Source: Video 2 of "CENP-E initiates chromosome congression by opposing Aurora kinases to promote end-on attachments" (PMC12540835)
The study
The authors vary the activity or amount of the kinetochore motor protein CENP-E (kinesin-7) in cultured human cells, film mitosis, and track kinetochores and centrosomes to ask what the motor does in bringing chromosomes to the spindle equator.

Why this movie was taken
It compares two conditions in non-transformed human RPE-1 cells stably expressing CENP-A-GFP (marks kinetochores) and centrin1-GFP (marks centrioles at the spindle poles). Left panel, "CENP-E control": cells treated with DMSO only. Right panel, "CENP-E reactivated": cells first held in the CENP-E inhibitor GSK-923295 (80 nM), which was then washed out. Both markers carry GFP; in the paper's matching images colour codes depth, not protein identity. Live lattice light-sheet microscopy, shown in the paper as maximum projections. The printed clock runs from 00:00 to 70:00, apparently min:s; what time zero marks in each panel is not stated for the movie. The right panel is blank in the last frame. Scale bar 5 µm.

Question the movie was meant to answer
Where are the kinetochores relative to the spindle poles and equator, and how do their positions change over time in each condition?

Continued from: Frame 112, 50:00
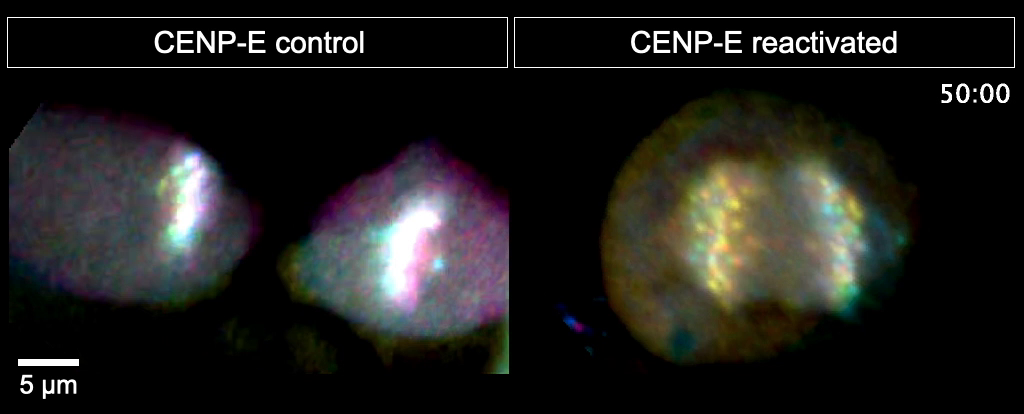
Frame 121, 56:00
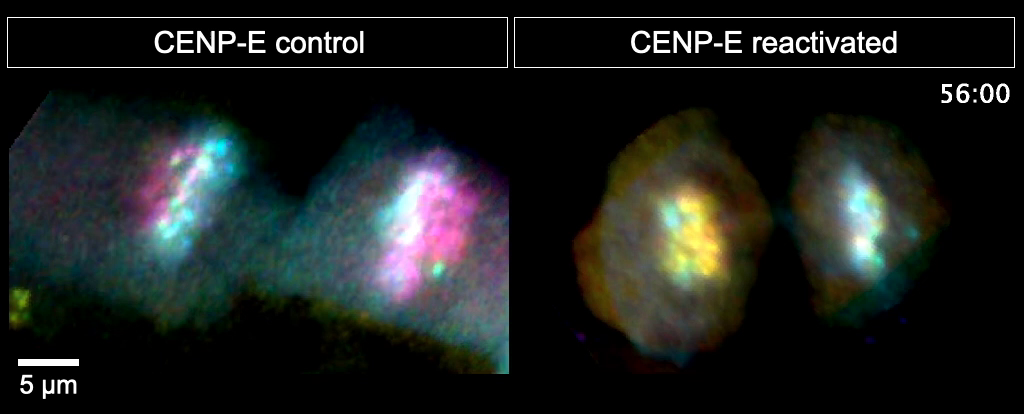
The reactivated cell completes anaphase and furrows on nearly the same schedule as the control. Its kinetochore sets part from about 10 to 13 µm by 52:00, then settle near 14 µm. The kinetochores trailing the left set at 52:00 rejoin it by 54:00, so no visible chromosome is left in the midzone. The furrow indents both sides by 52:00, narrows to a neck of roughly 8 µm at 54:00, and by 56:00 leaves two daughters joined by a faint bridge, probably the midbody. Recovery from CENP-E inhibition thus permits apparently balanced segregation here. The smaller final separation than the control's 17-19 µm could reflect less spindle elongation or tilt.

The control daughters meet again from 52:00 and overlap broadly by 56:00, most likely as they flatten and respread. Furrow regression is less likely but cannot be excluded in projection. Their kinetochore sets broaden, especially the right one, probably as nuclei reform and expand or turn within the flattening cells.

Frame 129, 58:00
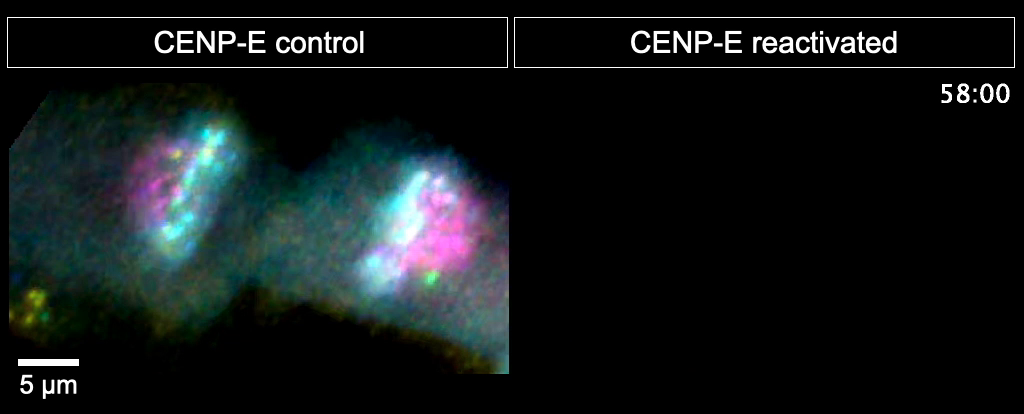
The control daughters keep respreading after division, and each is probably rebuilding a nucleus. The zone where they meet or overlap widens from roughly 7 to 9-10 µm as the notch between them becomes shallower, with no dark gap or clear boundary left. Loss of mitotic rounding and renewed adhesion would do this, but furrow regression still cannot be excluded in projection.

Their kinetochore sets remain about 20 µm apart, so they are no longer separating. Within each set, a row facing the sister cell and a poleward group occupy different depths, and the left set sits in a faint, smoother oval haze. That fits chromosomes enclosed in a young, tilted nucleus that may be re-importing soluble GFP, although chromatin-associated CENP-A-GFP could look similar.

The reactivated cell's record ends here. Its blank panel says nothing about the cell's fate: alignment, anaphase and furrowing were seen, but abscission and nuclear reformation were not.

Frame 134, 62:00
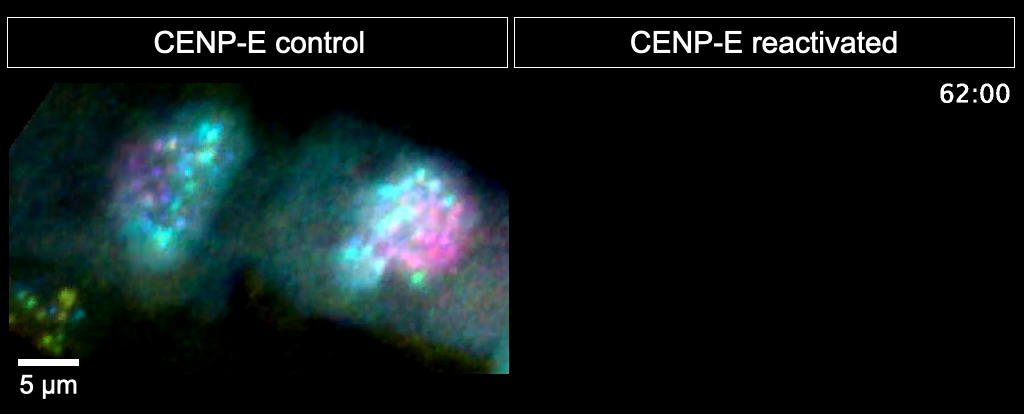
Both control daughters are probably expanding and remodelling their new nuclei. In the left daughter, the kinetochores, tightly packed at 58:00, spread into separate spots through a smooth oval haze that grows from roughly 12 to 14 µm long. In the right daughter, the dense row facing the sister breaks up into individual spots along a rounder nuclear outline. Chromosome decondensation and nuclear import would loosen the telophase array in this way, and the fuller haze supports envelope reformation. Nuclear turning may also contribute, since the depth coding shifts as well.

A single spot at its own depth stays beside the right nucleus as both shift about 1 µm toward the sister, so it is most likely the centrosome linked to that nucleus.

The daughters still touch, but a dark cleft now enters their contact from both sides. That weakens furrow regression and favours two respreading cells, although a midbody cannot be identified. The nuclei remain about 19-20 µm apart.

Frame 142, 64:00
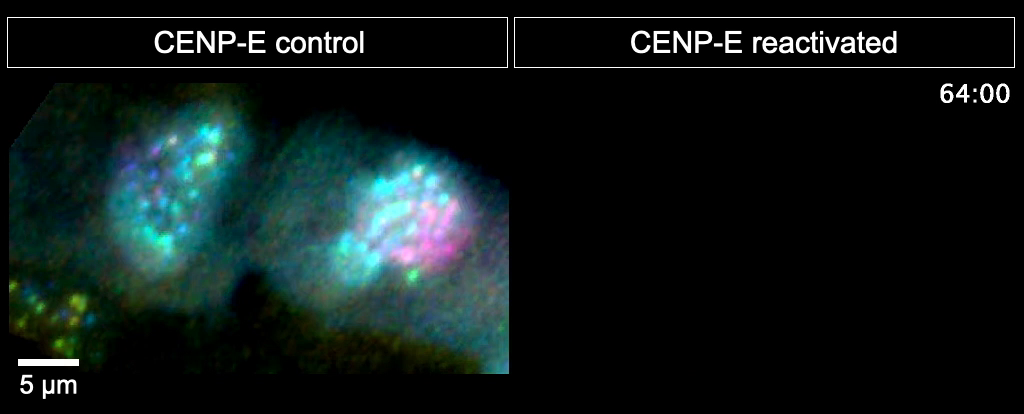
Both control daughters keep remodelling their nuclei in early G1, more by reorganising internally than by moving, since the nuclei stay about 19-20 µm apart. In the left daughter, the nuclear haze now fills a more even oval, still about 14 µm long, and its scattered kinetochores share more similar depth codes. The nucleus is therefore probably flattening or levelling as the cell respreads, with continued GFP import a possible contributor to the haze.

The right nucleus is less advanced or differently oriented. Its kinetochores still form short rows at distinct depths, and a lobe remains set off by an indentation. The probable centrosome sits near the mouth of this indentation and shifts by less than 0.5 µm, keeping its place beside the nucleus. A young nucleus reforming around the pole region could take this shape, though tilt could exaggerate it.

The cleft between the daughters is now better defined, with the right cell's facing edge easier to follow. This further favours two separate, respreading cells over furrow regression.

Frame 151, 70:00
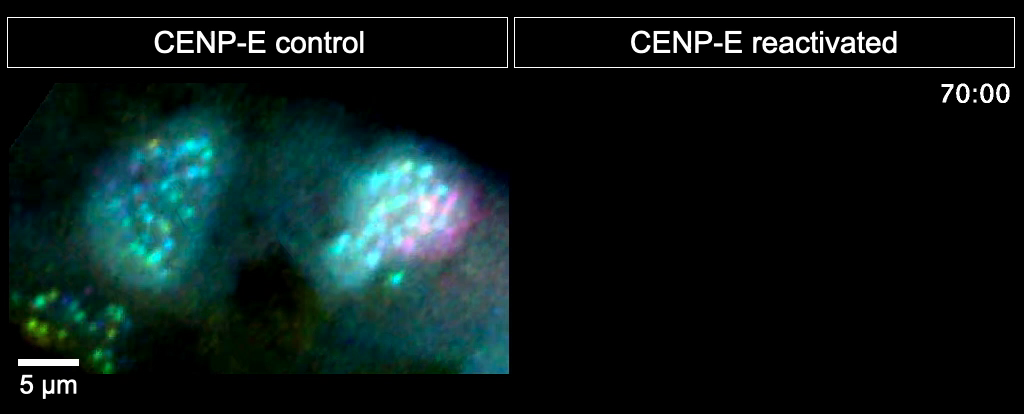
Both control daughters keep building interphase nuclei, about 30 minutes after anaphase began. The left nucleus grows mainly in width, by about 1 µm at a steady 14 µm length, which adds roughly 15% to its projected area, as its haze extends past the kinetochores on the side away from the sister. The kinetochores largely keep their relative pattern while spreading slightly, and their depth codes become still more alike. Import-driven swelling, chromatin decondensation and flattening with the respreading cell could all contribute.

The right nucleus hardly changes in projected size but fills in, keeping its lobe, indentation and kinetochores at distinct depths. Its probable centrosome moves over 1 µm toward the sister, still beside the indentation, which supports their linkage.

The daughters' contact is remodelled unevenly: a dark gap on one side widens from about 3 to 6 µm, probably as their margins pull back, while the opposite cleft becomes blurred. The facing edge I called better defined at 64:00 therefore did not stay so. The nuclei remain about 20 µm apart, so separate daughters are still likelier than furrow regression, but abscission is not shown.

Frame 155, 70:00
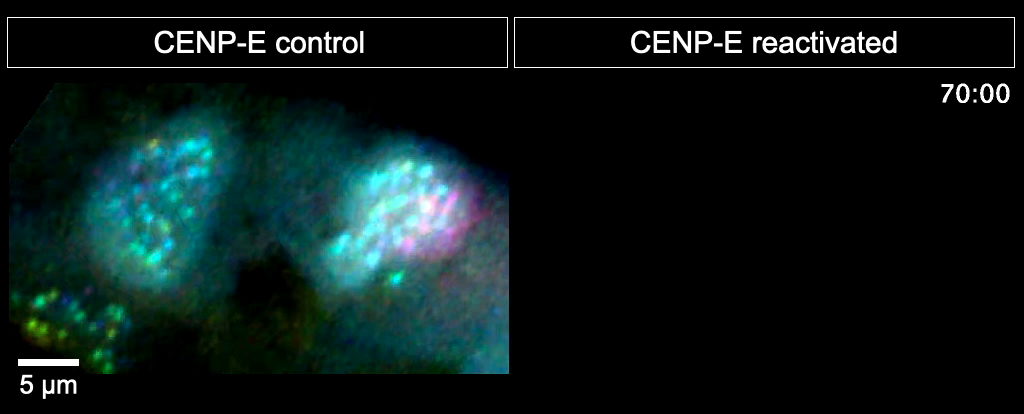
The control daughters show no further change. Kinetochores, nuclear haze and the probable centrosome all keep their places while the clock stays at 70:00, so this is the same time point held on screen and does not show that nuclear remodelling has stopped.

The record therefore ends with the control cell's chromosomes in two early G1 nuclei, with abscission unproven. Its kinetochores went from nuclear envelope breakdown through a ring to a plate in about 18-20 minutes, with none obviously left beside a pole once the poles could be identified, although part of the change from ring to band was the spindle turning edge-on. The reactivated cell instead kept kinetochores stranded on both sides of an existing plate, then brought them in at staggered times and at different paces by about 30:00 before dividing. That is consistent with CENP-E helping chromosomes start congression, but slow early movement is also seen, and with one cell per condition, unmarked washout timing and no microtubule label, the movie cannot show how the motor does this.

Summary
Mitotic kinetochores attach to spindle microtubules, gather chromosomes at the equator, then carry the separated sisters poleward. CENP-E, a plus-end-directed motor, is known to help polar chromosomes reach the equator.

The control cell lost its nuclear envelope by 16:00 and formed a kinetochore ring by 20:00. The ring became a forming plate by 28:00, midway between two probable centrosomes, while their depth codes converged, so the spindle was probably also swinging into the imaging plane. An aligned plate stood by 34:00. Sisters separated between 38:00 and 40:00; a furrow appeared by 44:00, and two nuclei were remodelling through 70:00.

The reactivated cell was already in mitosis at the start, with a plate and, from 02:00, kinetochores stranded on both sides. They made little net progress until about 12:00, then left at staggered times and at different paces, from about 0.3 to just over 1 µm/min, and all resolved ones had arrived by 30:00. Anaphase was clear at 50:00, possibly beginning at 48:00, and furrowing followed by 52:00. Recording ended before 58:00, so this cell's nuclear reformation was not seen.

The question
The movie answers it partly. In the control, kinetochores surround a cleared centre at 20:00, lie in a band between the probable poles by 28:00, and are aligned by 34:00–36:00. None was obviously left beside a pole once poles could be identified, but early pole distances are unknown and part of the ring-to-band change is probably rotation. In the reactivated cell, most kinetochores occupy the equator while others sit about 5–8 µm away on either side (02:00–12:00). These move inward at different times (12:00–30:00) and stay aligned at 36:00. The two clusters nearest the right pole waited until about 18:00–20:00 and moved fastest late; the main left cluster crept inward from 14:00. Delayed starts fit the data, but uniformly fast travel does not. In a companion movie of the study, cells with inhibited or depleted CENP-E still have polar groups at 80:00 on their own clock, so the clearance by 30:00 fits restored motor activity. Shared GFP, projection, two-minute sampling, one cell per condition and unmarked washout timing prevent firm conclusions about mechanism.

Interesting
1. Stranded chromosomes were released at separate times and several accelerated only near the equator. Each may need its own local switch, such as gaining a stable end-on attachment. I am fairly sure of the staggering and unequal pace, unsure of the cause. In the study's companion movie of a reactivated cell, Mad2 on polar kinetochores fades as they approach the plate, which fits. Faster 3D tracking with Mad2 and labelled microtubules in the same cell could show whether Mad2 loss precedes or follows the speeding up.

2. The reactivated cell waited about 18–20 minutes between its last visible arrival and anaphase, against roughly 4–6 minutes after the control's plate formed. Late-arriving kinetochores may silence the checkpoint slowly; unseen misalignment (a dim patch stayed 2–3 µm off the plate's upper end) or cell variation could also explain it. Confidence is low with one cell each. Mad2 and cyclin B1 reporters in many cells, with brief Mps1 inhibition, would help.

3. The reactivated plate and right pole drifted toward the nearby cortex at 40:00–44:00, then the left kinetochore set travelled farther in anaphase. Cortical dynein might shift and later recentre the spindle. The asymmetry is moderately clear, the mechanism speculative. Imaging membrane, NuMA and dynein, then acutely depleting NuMA, could test it.

